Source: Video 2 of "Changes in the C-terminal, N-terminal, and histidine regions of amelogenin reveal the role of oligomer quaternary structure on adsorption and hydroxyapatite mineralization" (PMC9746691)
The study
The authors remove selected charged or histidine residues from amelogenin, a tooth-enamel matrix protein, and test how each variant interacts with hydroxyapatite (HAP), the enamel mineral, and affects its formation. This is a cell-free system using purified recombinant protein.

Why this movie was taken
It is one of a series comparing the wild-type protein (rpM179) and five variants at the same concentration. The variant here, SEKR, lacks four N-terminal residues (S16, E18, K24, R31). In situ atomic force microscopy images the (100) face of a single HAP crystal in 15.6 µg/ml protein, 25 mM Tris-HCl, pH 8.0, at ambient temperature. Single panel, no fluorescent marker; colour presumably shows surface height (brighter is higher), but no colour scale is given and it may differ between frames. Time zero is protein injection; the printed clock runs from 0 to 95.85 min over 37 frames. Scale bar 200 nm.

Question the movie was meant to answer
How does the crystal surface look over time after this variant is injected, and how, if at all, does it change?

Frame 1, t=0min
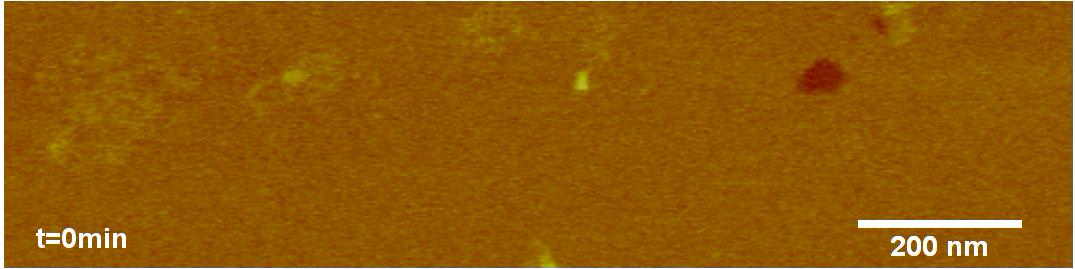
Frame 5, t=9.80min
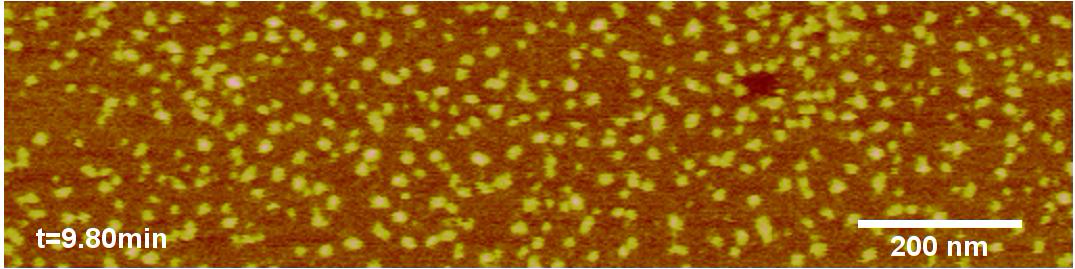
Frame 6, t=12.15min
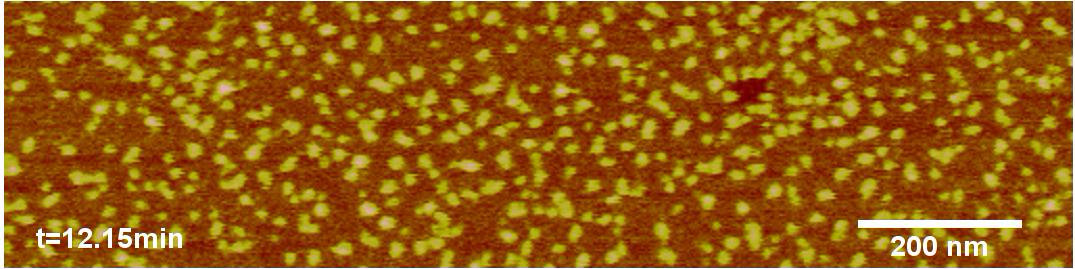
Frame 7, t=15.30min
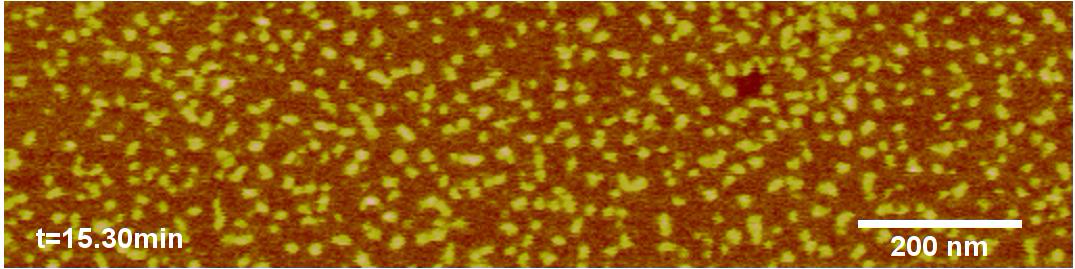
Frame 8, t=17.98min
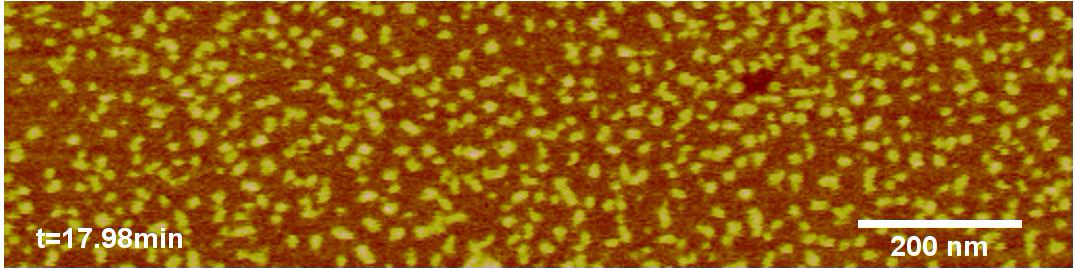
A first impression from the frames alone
The first SEKR particles appear clustered in a halo around the pit. At 1.98 min roughly nine or more separate particles surround the pit, including a loose row just below it. Equal lengths of the same scan rows elsewhere carry far fewer. Comparing within the same rows removes the scan-timing gradient that explains the empty lower part of this frame. By 9.80 min the rim was no denser than nearby mineral (note 1), so any preference would be transient and later masked by filling. Several particles lie near the rim rather than on the step, which suggests altered or more charged mineral around the pit, or a local ion gradient, rather than simple step binding. Counts are small and this could be chance or an unseen residue.

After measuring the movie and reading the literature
Early protein specks near pit: probably chance
At one pit, 10 of the first 77 protein particles lie within 50 nm of its edge where about 5 are expected, but the next 186 arrivals show no such excess and a second movie of the same protein shows none at its pits, so chance is the likeliest cause, although a weak preference for the pit rim is not excluded.

The question is whether the first SEKR oligomers to land on hydroxyapatite prefer the mineral around a pit. If so, a defect would be a docking site for an enamel protein. The evidence is one pit in one movie, and the one later-time test that went against my reading comes first.

New particles appearing in frames 5-15 are in excess within 20 nm of the pit: 16 against 6.3 expected (p=0.001), more than at any of eight fake pits placed along the same rows. Counting only those that persist into the next frame leaves 10 against 4.5 (p=0.013). This may be binding at the rim, late filling of rim space left empty, or flickering detection beside the shrinking dark pit; I could not separate these. A weak rim preference therefore stays open.

The early halo itself is only partly there. At 1.98 min, 10 of 77 particles lie within 50 nm of the pit edge against 5.0 expected in the same scan rows (p=0.026; 0.025-0.058 with other thresholds). All ten reappear in the next scan, so they are real objects. The excess is mostly within 20 nm (5 vs 1.6). The 20-50 nm zone, on which the altered-mineral or ion-gradient reading rests, is 5 vs 3.4 and not significant. No charge or ion measurement exists, so that mechanism is untested.

Three findings favour chance. A cluster this large appears at some ring position in 65% of random patterns, and this pit was picked after looking, in the densest fifth of the image. The next 186 arrivals put 9 within 50 nm against 9.8 expected, and none within 20 nm against 2.5; a site that attracts protein should have kept doing so unless it was full. And in Video 8, the same variant at 125 ug/ml, pits have 70-76 particles nearby against 69-73 expected. That movie is crowded and its registration uncertain, so it weakens the claim without closing it. Power is also low: frame 2 would detect a true twofold halo only 43% of the time.

Pre-existing residue is possible; frame 1 shows no raised ring around the pit.

The paper prints this frame (Figure 2B), plots only total coverage (Figure 3A), and says that adsorbates at low coverage were isolated oligomers or small clusters. It does not analyse pits. The nearest defect-decoration paper that I opened concerns small dipolar molecules on KCl.

I put chance at 0.6 and a weak rim preference at just under 0.2. Several pits, low concentration and faster early scans would decide.

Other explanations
1) A weak real preference for the pit rim, within about 20 nm (about 0.2). For: 5 vs 1.6 in frame 2 and 16 vs 6.3 late. Against: 0 vs 3.0 in frames 3-4; Video 8 pits 24-27 vs 26.5-27.9 at 0-20 nm, although that movie is 8-fold more concentrated, already crowded and poorly registered.
2) Altered or charged mineral or an ion gradient reaching 20-50 nm, as the first reader proposed (about 0.03). Against: 20-50 nm is 5 vs 3.4 in frame 2 (p=0.26), and 20 vs 16.0 late (p=0.18). Never directly tested.
3) Pre-existing residue (about 0.1). Frame 1 shows no raised ring: the median row-corrected signal from 4 to 120 nm differs by at most 1 grey level. Visible residue by a second small pit was masked; thinner residue is not excluded.
4) Scan or detection artefact (about 0.07). Frame 2 particles reappear and row matching removes the scan-time gradient; flicker near the pit remains possible for the late counts.

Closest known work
PMC9746691 (opened; the source): same frames and the phrase 'small clusters of oligomers' at low coverage; no position relative to pits. PMC3323918 (passages opened): MSPS molecules evaporated on KCl diffuse to step edges and impurities; same general idea of defect decoration, but a small dipolar molecule and no protein or liquid. PMC4109566 (passages opened): amelogenin adsorbed on hydroxyapatite is degraded faster; no spatial placement in the passages read. Searches 24, 25 and 31-33 returned no paper whose title or opening mentions amelogenin clustering at hydroxyapatite pits. Tao et al. 2015 and 2019, the likeliest places, were not read. What would be left as new, if real, is a weak early rim preference of SEKR at a pit; that is not established.

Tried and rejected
The first detector marked the pit rim and background noise; replaced by a pit-clipped one with higher thresholds. An automatic step finder in Video 13 outlined bright deposits as steps and gave a false 3.2x enrichment; hand-traced steps replaced it. The sliding-ring fraction of 0.000 was not used as a p value because placements overlap. Totals in frames 3-16 are not replication because they reuse frame 2 particles; new arrivals were tested instead. My first draft said later arrivals show no preference; the pooled test shows that this holds only for frames 3-4, so the claim was narrowed and the chance probability lowered.

